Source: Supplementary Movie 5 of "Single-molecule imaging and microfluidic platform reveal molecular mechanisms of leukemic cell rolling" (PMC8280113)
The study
The authors flow human leukemic progenitor cells (KG1a line) or primary CD34-positive blood stem/progenitor cells through a microfluidic chamber coated with recombinant human E-selectin. They image selectin ligands on the rolling cells, including on the thin membrane extensions called tethers (behind the cell) and slings (in front of it).

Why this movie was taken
It looks at the selectin ligand PSGL-1 on a sling of a live, untreated KG1a cell; a companion movie shows a tether. PSGL-1 is immunolabelled with Alexa-Fluor-555-conjugated antibody (clone KPL-1), the only marker; brighter means more label. Slings stretched by the flow lie parallel to the surface, which helps keep them in focus. Single panel, wide-field fluorescence, shear stress 2 dyne cm⁻² (0.2 Pa). The colours appear to be a blue-to-white intensity display. Exposure in the study was 30 ms; this movie's frame interval is not stated and no clock is printed. Scale bar 10 µm.

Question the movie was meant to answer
How is PSGL-1 distributed along a sling, and does its position change over time?

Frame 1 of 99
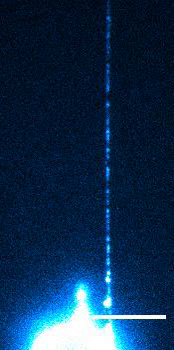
A KG1a cell is held on E-selectin under flow, with a single membrane sling stretched ahead of it. Rolling cells of this kind brake by making and breaking bonds between E-selectin and glycosylated ligands such as PSGL-1. In other leukocytes, PSGL-1 is concentrated on microvilli. Bonds under load can pull these into thin membrane tethers behind the cell, and a tether that lets go at its rear can be swept forward as a sling, which may then lay new ligand onto the surface ahead.

The sling is already long and taut here: it runs straight for more than 40 µm and leaves the field, so its far end and any anchorage there cannot be seen. PSGL-1 label lies along it as a row of puncta and short patches separated by dim gaps, rather than as an even coat. The brightest clusters sit near the cell, perhaps where more membrane or microvillus-derived ligand remains. A short, heavily labelled protrusion rises from the cell beside the sling, perhaps an early or partly extended projection. The cell body is saturated, so its own PSGL-1 pattern is unreadable.

One frame cannot show whether these patches are fixed or mobile. Later frames will test whether PSGL-1 diffuses, drifts with the membrane or stays put; the bivalent antibody could itself promote some clustering.

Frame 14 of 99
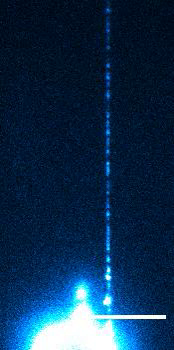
The sling behaves as a springy strand that first shortens toward the cell and then lengthens again, carrying its PSGL-1 with it. While the cell barely moves, patches slip back together until about frame 9, by roughly 0.7 µm in the outer half and 0.3 µm mid-sling, but not at the bright clusters. They then run forward just as coherently, by about 1.5 µm in the outer half, 0.9 µm mid-sling and 0.3 µm at the clusters, ending beyond where they began. Displacement that grows away from the cell fits changing tension in the membrane tube, perhaps because flow drag or the unseen far anchorage changed. PSGL-1 diffusion would not move neighbours together.

Local rearrangement rides on this. In the outer half one PSGL-1-poor gap fills while another opens beside it, so label can redistribute over about a micrometre, probably by diffusion within the membrane, yet most patches and gaps keep their order. The clusters and the neighbouring protrusion creep forward together by only about 0.2–0.3 µm, so the cell is nearly arrested.

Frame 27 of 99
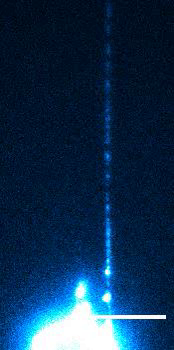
The sling goes on lengthening or having its membrane drawn forward, and PSGL-1 is carried with it. Patches advance together away from the cell, and the farther out they lie the farther they go. The cluster nearest the cell moves about 0.5 µm, the next about 0.7 µm, mid-sling patches about 1.5 µm and the outermost patches more than 2 µm. The protrusion advances by only about 0.4 µm, so cell creep cannot account for it all. Flow drag probably stretches the strand or pulls more membrane through it.

The order of patches and gaps survives, including a broad PSGL-1-poor gap in the outer sling, so transport of membrane dominates over mixing here. Some local change continues: a punctum lying about 1 µm ahead of the outer bright cluster merges into it or spreads out around frame 22, which could be diffusion or fusion of two clusters, and the spacing of the two bright clusters becomes slightly wider. The outer sling looks dimmer and broader, so defocus as well as bleaching, rather than ligand loss, may explain its fading.

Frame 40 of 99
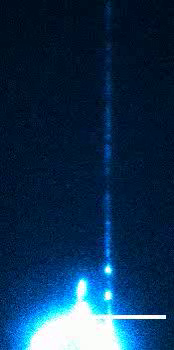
Forward transport of PSGL-1 along the sling becomes slower and changes its pattern. The two bright clusters advance only about 0.2–0.3 µm, matching the neighbouring protrusion, and keep a spacing of about 3.5 µm, so the cell is only creeping. The strand just ahead of them moves more, with its labelled bands advancing about 1 µm and the mid-sling patch about 0.7 µm, mostly in a late step. The outermost patches first slip back and end only about 0.2–0.4 µm forward.

The inner sling is therefore still gaining length beside the clusters while the outer sling shortens slightly, which could mean that membrane is being fed in from the cell end as tension farther out relaxes. This is the reverse of the earlier pattern, so the sling is not under steady stretch.

The strand looks smoother because it has gone progressively out of focus, broadening along its whole length, so the smoothness says little about PSGL-1 spreading and the distances are less certain. The persistent clusters remain candidates for large or tethered assemblies, although their saturation hides exchange of molecules.

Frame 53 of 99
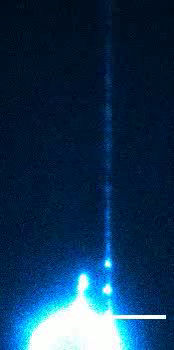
The cell and the near part of its sling move forward together in short steps, so PSGL-1 is carried here mainly by cell movement rather than by fresh stretching. The two bright clusters are almost still at first, then advance about 0.9 µm in total with their spacing still near 3.5 µm. The neighbouring protrusion advances by a similar distance. Such stop-and-go creep would fit a few E-selectin bonds letting go and the load passing to others, although bonds are not visible here.

Farther out, the mid-sling patch and the edge of the labelled stretch bordering the PSGL-1-poor gap also shift forward by roughly 1 µm, too close to the cell's own movement to demand much extra extension. Between the clusters and that gap, label now looks nearly continuous, but the strand's image has widened strongly along its length, so defocus is enough to explain this and it is not evidence of PSGL-1 spreading. The clusters' stable spacing through this movement strengthens the case that they are large or anchored assemblies.

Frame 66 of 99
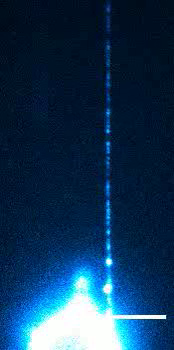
The outer sling shortens back toward the cell while the cell itself is almost arrested, probably because its E-selectin bonds hold against the flow. The two bright clusters creep forward by only about 0.1–0.3 µm and keep nearly the same spacing. Outer patches instead slip toward the cell, by about 0.3 µm halfway along and 0.8–0.9 µm near the far edge, mostly before frame 62. As in the first frames, the strand can relax as well as extend, so its tension varies even when the cell does not move.

PSGL-1 is again resolved as discrete puncta and short patches. The strand sharpens suddenly early in the interval while the neighbouring protrusion blurs, so the focal plane or the cell's tilt has changed; the protrusion has not necessarily retracted. Once the strand is sharp, small gaps open and fill between neighbours beyond what its shortening explains, so local PSGL-1 diffusion is likely, perhaps slowed by clustering or antibody cross-linking.

In frame 65 a faint labelled streak, about 12 µm long, appears for one frame well to the side of the cell, probably a labelled particle passing in the flow.

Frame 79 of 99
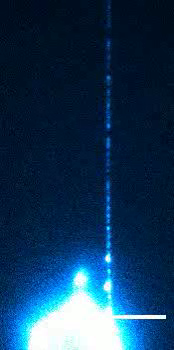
The sling's membrane is again drawn forward faster than the cell moves, carrying PSGL-1 with it, and then slips part of the way back. The two bright clusters advance only about 0.3–0.5 µm, roughly in step with the cell. The PSGL-1-poor gap in the outer half and the patches on both sides of it advance about 0.8 µm by the middle of the interval, then return about 0.2–0.3 µm toward the cell. Extension followed by partial recoil fits an elastic strand whose tension rises and falls under flow drag, perhaps with some extra membrane drawn in when the cell shifts. The labelled stretch nearer the cell moves little more than the cell itself, and the cluster spacing widens only slightly.

A small punctum becomes distinct between the clusters. It could be PSGL-1 leaving a cluster or diffusing in, or label better resolved by refocusing. Midway, defocus makes the label look continuous, then puncta return, so that smoothing was optical. Persistence of the gap while it travels suggests that PSGL-1 diffusion is too slow or hindered to fill it over this interval.

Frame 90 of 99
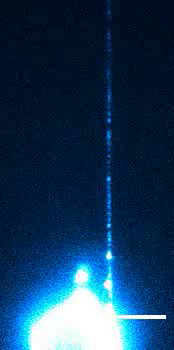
The sling membrane is still being drawn forward, and its PSGL-1 pattern moves with it, with displacement increasing away from the cell. The protrusion and both bright clusters advance about 0.3–0.5 µm, consistent with cell creep. The front of the mid-sling labelled stretch moves 0.5–0.7 µm, the PSGL-1-poor gap with its bordering patches about 0.9 µm, and another gap near the far edge about 1.2 µm. This gradient, a lengthening of nearly 3%, supports slight stretching or membrane feeding under flow drag. The gaps' survival again argues that PSGL-1 does not mix freely over this interval.

The punctum between the clusters merges into a more even strand while puncta farther out stay distinct. PSGL-1 may have spread locally, but bleaching or a local focus change could do the same.

The cluster nearest the cell now bulges clearly to one side of the strand. This qualifies the earlier reading of it as an anchored assembly within the tube: it may be a small membrane bulge or neighbouring microvillus tip, perhaps explaining why it follows the cell.

A second faint streak crosses the field to the side of the cell for one frame, at frame 87, again probably passing labelled material.

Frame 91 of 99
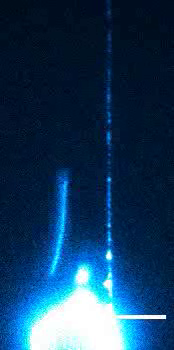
The cell, its protrusion and the sling stay put, with both bright clusters, the finer puncta and the PSGL-1-poor gap essentially in place. Over this single step, the E-selectin bonds hold against the flow and no PSGL-1 transport is resolved.

Beside them, PSGL-1-labelled material appears abruptly as a curved streak about 15 µm long, with no visible connection to the cell. It is brighter and nearer the cell than the faint streaks of frames 65 and 87, and probably comes from a membrane fragment or other labelled particle carried past by the flow and smeared during exposure. Its even label, unlike the sling's puncta, and its path bending past the cell's flank before aligning with the sling fit this reading. With the study's 30 ms exposure, it would travel roughly 0.5 mm/s, plausible two to three micrometres above the surface at this shear.

A second sling swinging forward after a tether released is possible, especially given the streak's diffuse side. Breaking a load-bearing tether makes rolling neutrophils jump forward [PMC4928115], and this cell takes no such step; a lasting, attached strand would favour a sling.

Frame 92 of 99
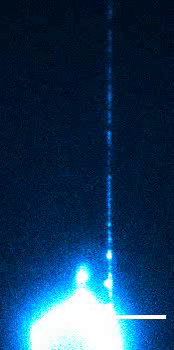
The cell stays held by its E-selectin bonds while the PSGL-1-labelled streak beside it vanishes within one step, leaving no attached strand. This supports the earlier reading of a membrane fragment or labelled particle carried past by the flow. A newly swung sling should have persisted, although a free strand swept away or lifted out of focus cannot be fully excluded. The cell's protrusion and both bright clusters stay within about 0.2 µm, so the passage coincides with no visible loss of adhesion.

The sling barely changes either. Its patches and the PSGL-1-poor gap shift forward by at most about 0.1–0.2 µm, no more than the clusters allow for, so no stretching is resolved over this single step. The punctum that marked the front of the mid-sling labelled stretch becomes less distinct, through local PSGL-1 movement or slight defocus, which makes that front look farther from the cell than the strand has actually moved.

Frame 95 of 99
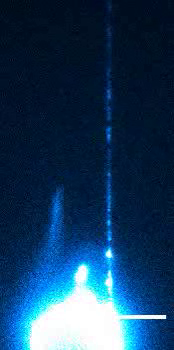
The sling's outer membrane is still being drawn forward while the cell only creeps. The two bright PSGL-1 clusters advance about 0.1–0.2 µm and the front of the mid-sling stretch about 0.3–0.5 µm. The PSGL-1-poor gap farther out, with the patch behind it, advances about 0.5 µm in small, fairly even steps, and the strand near the far edge 0.7–1 µm. This supports the stretching or membrane feeding noted before, and the gap again travels without filling.

Another labelled streak now appears abruptly on the cell's flank side, at least 14 µm long, broader and fainter than the sling, and bending into line with it. Its length is close to that of the streak at frame 91, as expected if both were smeared over one exposure, so another labelled particle or membrane fragment following the flow, out of focus, is the likelier source. A loose strand flicking in and out of the focal plane remains possible; the streak's rear is lost in the cell's glow, so attachment cannot be judged. The cell shows no lurch that would indicate lost adhesion.

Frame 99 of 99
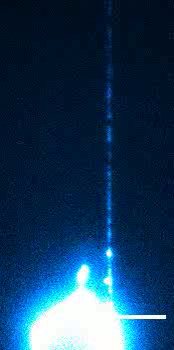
The PSGL-1-labelled streak seen at frame 95 is gone after one step and does not return, while the cell, its protrusion and the sling stay essentially in place. The cell's E-selectin bonds evidently still hold. Repeated brief appearances with no lasting strand favour labelled particles or membrane fragments passing in the flow, though a loose strand leaving focus remains possible.

Forward transport along the sling has paused: both bright clusters advance only about 0.1–0.2 µm, the PSGL-1-poor gap and its patches hardly move, and the strand near the far edge slips back by about 0.2 µm. The cluster nearest the cell again projects to one side, by only about 0.15 µm more than at frame 95 and much as at frames 90–92, with the strand running past its edge. This favours a side bulge or neighbouring microvillus tip over an assembly inside the tube.

Overall, PSGL-1 occupies discontinuous patches whose positions change mostly with the cell and with the lengthening and shortening of the strand, and partly by local rearrangement. Gaps that can be followed from the first frame to the last suggest that diffusion is too slow or hindered to even out the pattern.

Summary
A KG1a cell can brake under flow because E-selectin bonds with ligands such as PSGL-1 form and break. In neutrophils, a tether that breaks can swing forward as a sling, and the cell jumps forward when it breaks [PMC4928115]. Here the sling already exists in frame 1, runs more than 40 µm ahead and leaves the field, so neither its formation nor its far anchorage is seen. No clock is given, so times are frame numbers.

The cell stays attached and creeps forward about 3 µm by frame 99, often in small steps (notably frames 44–53). The sling stays straight but alternately shortens and lengthens: its outer part slips back toward the cell in frames 1–9, runs forward in 9–27, slips back in 53–66, and is drawn forward again in 66–95 with a brief partial recoil in 74–79. PSGL-1 patches move together in these changes. Smooth-looking label around frames 35–53 and 69–74 was defocus. Labelled streaks appear for single frames at 65, 87, 91 and 95 without visible loss of adhesion. Dimming of the outer strand probably reflects bleaching and focus.

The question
The movie answers this partly. Distribution is clear: PSGL-1 forms discontinuous puncta and short patches separated by dim gaps, best resolved in frames 1–20, 57–67 and 76–91, with two bright clusters near the cell.

Positions also change, mostly because the membrane moves. Both clusters advance 3–3.6 µm by frame 99 with the cell, while a PSGL-1-poor gap in the outer sling advances more than 5 µm. Neighbouring patches move in the same direction, usually farther the more distant they are from the cell.

Local rearrangement is smaller: gaps fill and open in the outer half in frames 5–13, and a punctum joins the outer bright cluster or spreads around frame 22. Diffusion of PSGL-1 could do this, but two broad gaps persist from the first frame to the last, arguing against rapid mixing. Measuring diffusion here would require subtracting the strand's own movement. Bivalent antibody may affect both clustering and mobility.

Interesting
1. The strand lengthens and shortens by several percent while the cell hardly moves. The distance from the outer bright cluster to the outer gap varies between about 29.4 and 32 µm. Tension in the sling may vary with flow or with the hidden far end. Confidence is high for the movement and low for its cause. Dual labelling of PSGL-1 and membrane lipid, a view of the far end and shear steps would separate elastic strain, membrane flow and protein motion.

2. The cluster nearest the cell sits slightly aside even in frame 1, and the strand runs past it in frames 82–92 and 99. It may be a side bulge or neighbouring microvillus tip rather than an assembly within the tube. Grape-like swellings on neutrophil tethers have been suggested to be remnants of microvilli [PMC4928115]. Confidence is moderate. Three-dimensional super-resolution imaging with membrane and actin labels, or correlative electron microscopy, could test this.

3. Brief labelled streaks are probably shed membrane or particles carried by flow. The brightest is about 15 µm long, implying roughly 0.5 mm/s if smeared over 30 ms, and in the companion tether movie a labelled speck also drifts downstream past the strand. Confidence is moderate; a loose strand remains possible. Faster volumetric imaging, a membrane dye and cell-free antibody controls would distinguish these.

